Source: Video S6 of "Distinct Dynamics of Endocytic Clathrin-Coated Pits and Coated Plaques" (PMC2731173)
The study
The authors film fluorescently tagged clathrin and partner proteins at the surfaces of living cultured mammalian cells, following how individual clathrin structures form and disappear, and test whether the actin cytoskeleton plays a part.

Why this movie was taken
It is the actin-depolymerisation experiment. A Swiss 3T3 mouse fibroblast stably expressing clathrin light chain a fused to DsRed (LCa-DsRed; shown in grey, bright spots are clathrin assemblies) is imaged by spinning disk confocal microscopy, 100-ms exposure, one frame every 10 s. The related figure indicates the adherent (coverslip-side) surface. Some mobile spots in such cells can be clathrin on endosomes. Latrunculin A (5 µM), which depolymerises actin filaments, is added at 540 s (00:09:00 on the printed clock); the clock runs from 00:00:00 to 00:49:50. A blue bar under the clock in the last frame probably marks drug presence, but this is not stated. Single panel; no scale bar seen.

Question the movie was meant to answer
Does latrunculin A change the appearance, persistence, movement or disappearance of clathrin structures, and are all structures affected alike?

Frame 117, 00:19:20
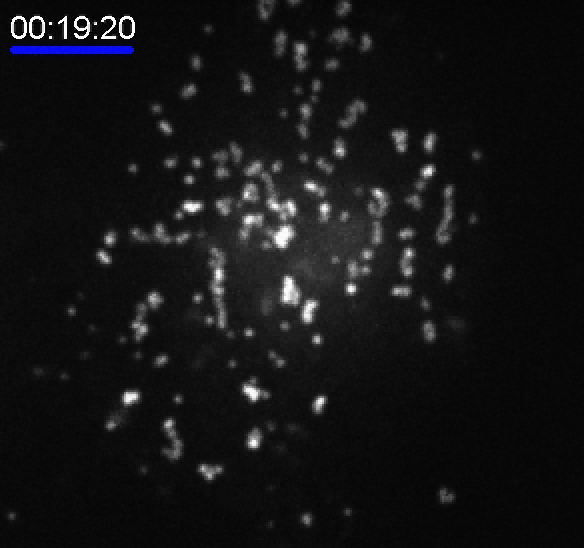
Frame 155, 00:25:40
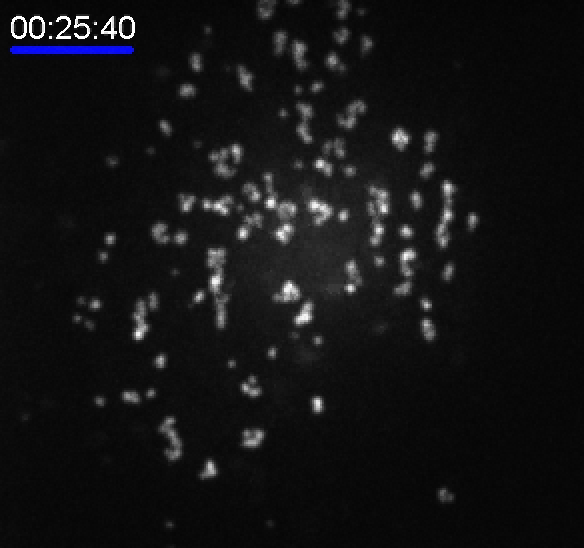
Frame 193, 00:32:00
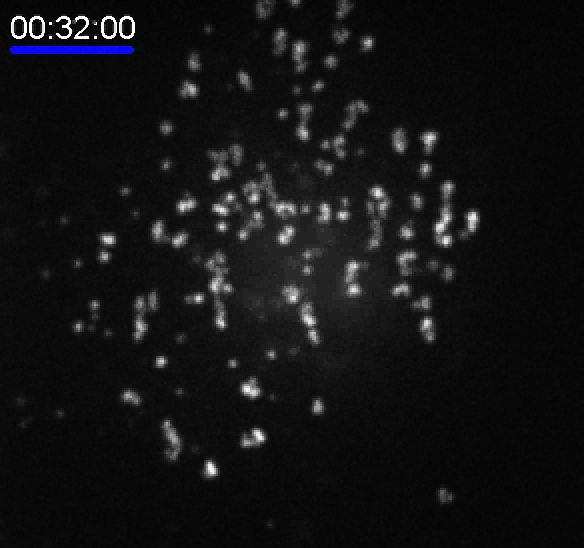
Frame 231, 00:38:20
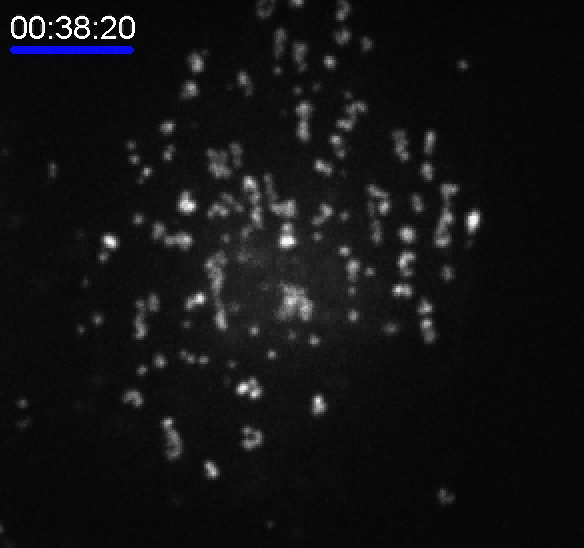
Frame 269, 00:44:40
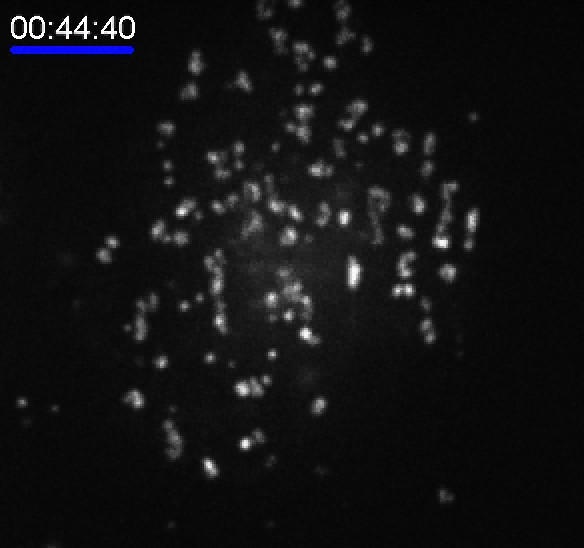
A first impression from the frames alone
A new clathrin line is built stepwise, parallel to the old marginal row, after latrunculin. Frames: a dim fixed spot appears outside the row at about frame 86, gains clathrin, is compact and very bright by frame 231, gains a second focus lower down by frame 269 and is one rod by frame 300. Further dim spots settle in a short file beyond the row's lower end from about frame 265. The rod runs almost parallel to the row formed before the drug. Inference: oriented, one-dimensional clathrin recruitment may not need dynamic actin as its template. Adhesion remnants, substrate or matrix fibres, a membrane fold along the edge or drug-resistant filaments could set the line. This goes beyond persistence, because the order is extended under the drug.

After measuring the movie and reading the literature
A new clathrin rod grows after actin drug
In one cell, about five minutes after an actin-dissolving drug was added, one new fixed clathrin spot appeared at the side edge and grew over more than 35 minutes into a beaded rod lying along that edge, although the paper says that new long-lived clathrin patches stop forming under the drug.

What cannot be tested comes first: there is one latrunculin movie, one cell and one rod, with no membrane, adhesion or actin marker. Cause and template are open.

A coated plaque is a flat, long-lived clathrin patch on the side of the cell touching the coverslip. The paper uses this movie to argue that without dynamic actin old plaques freeze and new ones stop forming. The first reader saw an exception, and it is there.

Outside a row formed before the drug, a site at background up to frame 78 lights up at frames 79-84, about five minutes after latrunculin. It never leaves. Its signal rises 12-14-fold while the row rises and falls back. It grows from spot-sized to about 47 px, with a second focus joining below at frame 225. The result is a thin but still beaded rod. Fainter fixed spots appear further along the same line from frame 248. Drift does not explain it, and plaques nearby do not fluctuate with it.

So one long-lived clathrin structure was born and built under the drug. If it is a plaque, it contradicts the strong wording in the text and in the Fig S1 and Fig 9 legends, though the Fig 2F legend says only that new plaques decrease. The exception is rare. Of 116 late spots, 99 were present soon after the drug; three traced to a post-drug birth before frame 200, and one of those three is the rod. Of 12 late objects without an early counterpart, one is strongly elongated. The paper's main conclusion therefore largely holds in this cell.

The template idea is not shown. Clathrin spots visit the same strip in 38 of 55 frames before the drug, and files along the margin are seen by eye in untreated Video S2. A structure confined between the old row and the edge could come out parallel without a hidden track. Against that simple reading, only 2 of 30 other elongated objects are as close to the row's angle, so an adhesion line or fibre stays possible. Also against my reading: the rod could be a chain of stalled pits, and another margin spot lit up within about a minute of it, so a local change at the edge is not excluded.

Later work found that cytochalasin D does not prevent large static clathrin structures and increases them along linear tracks. What is left as new is one birth followed in time. Fig S1 could not be displayed. Decisive tests: many treated cells scored for birth time and angle to the margin, with AP-2, integrin beta5, membrane and F-actin markers.

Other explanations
(a) Linear adhesion remnant or substrate/matrix fibre as template, about 0.17. For: rod and late file nearly collinear over about 150 px; only 2 of 30 other elongated objects lie within 5 degrees of the row. Against: this line also follows the apparent margin; no adhesion marker.
(b) Row of stalled or hot-spot pits rather than a plaque, about 0.15. For: persistent valley, second focus at frame 225, rod fluctuation 14% against 7.5% in the row. Against: no whole focus is lost for >2,150 s, whereas the paper's pits under the drug last 92 s on average.
(c) Fold, upturned edge or local focus change at the margin, about 0.1. For: second edge spot lights up almost together; rising edge background; no membrane channel. Against: 12-14-fold slow growth that the row 25 px away does not follow (detrended correlation -0.01; four control plaques -0.03 to 0.28).
(d) Residual or drug-resistant actin, about 0.03; untestable here.
(e) Drift or splice: not supported after frame 57.

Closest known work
Nearest: PMC6148028 (passages opened): cytochalasin D and blebbistatin 'did not prevent the formation of large and static' clathrin structures in HeLa on glass. Same: such structures do not require actin. Left as new: one birth followed in time under latrunculin, in the 3T3 movie used to argue the opposite, and its lengthening along the margin.
PMC10431708 (passages opened): cytochalasin D increases stable clathrin structures along linear tracks. Same: oriented accumulation with actin inhibited. Differs: known track, cancer cells.
PMC5511353 (passages opened): latrunculin A increases plaques. Differs: no single birth or line in the passages read.
PMC10225744 (passages opened): new flat lattices form with integrin beta5; de novo events are rare. Differs: no actin drug in the passages read.
PMC4846324 (passages opened): clathrin/Dab2 join integrin-beta3 clusters without force. Differs: ends in endocytosis.
PMC10920918 (passages opened): canonical and clathrin-type adhesions interconvert; no latrunculin passage found.
PMC9576739 (passages opened): actin pushes at lattice edges; no rod birth in the passages read.

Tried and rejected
Drift/splice, saturation, global focus change and pre-existing precursor: none supported.
My first claim that a parallel rod has 'little surprise' was too strong: 18 of 30 other elongated late objects lie within 20 degrees of vertical, but only 2 of 30 within 5 degrees of the row, so close parallelism is not explained by the general bias alone. It is still a single rod, chosen because it was parallel.
My first claim that the middle fills in is only partly right: a valley remains.
Generality: 99 of 116 late spots were already there at frames 57-80. Three of 116 trace back to a post-drug birth before frame 200 (frames 84, 87, 109), and 1 of the 3 is a rod; the frame-109 site is among spots that come and go. Of 74 late segmented objects, 12 had no early counterpart and 1 of 12 has an axis ratio near 4. The other 11 are small, so 'oriented recruitment under the drug' is not general.
Automatic edge-gradient fit failed beside bright structures. A normalisation rerun of registration crashed and was replaced by centroids.

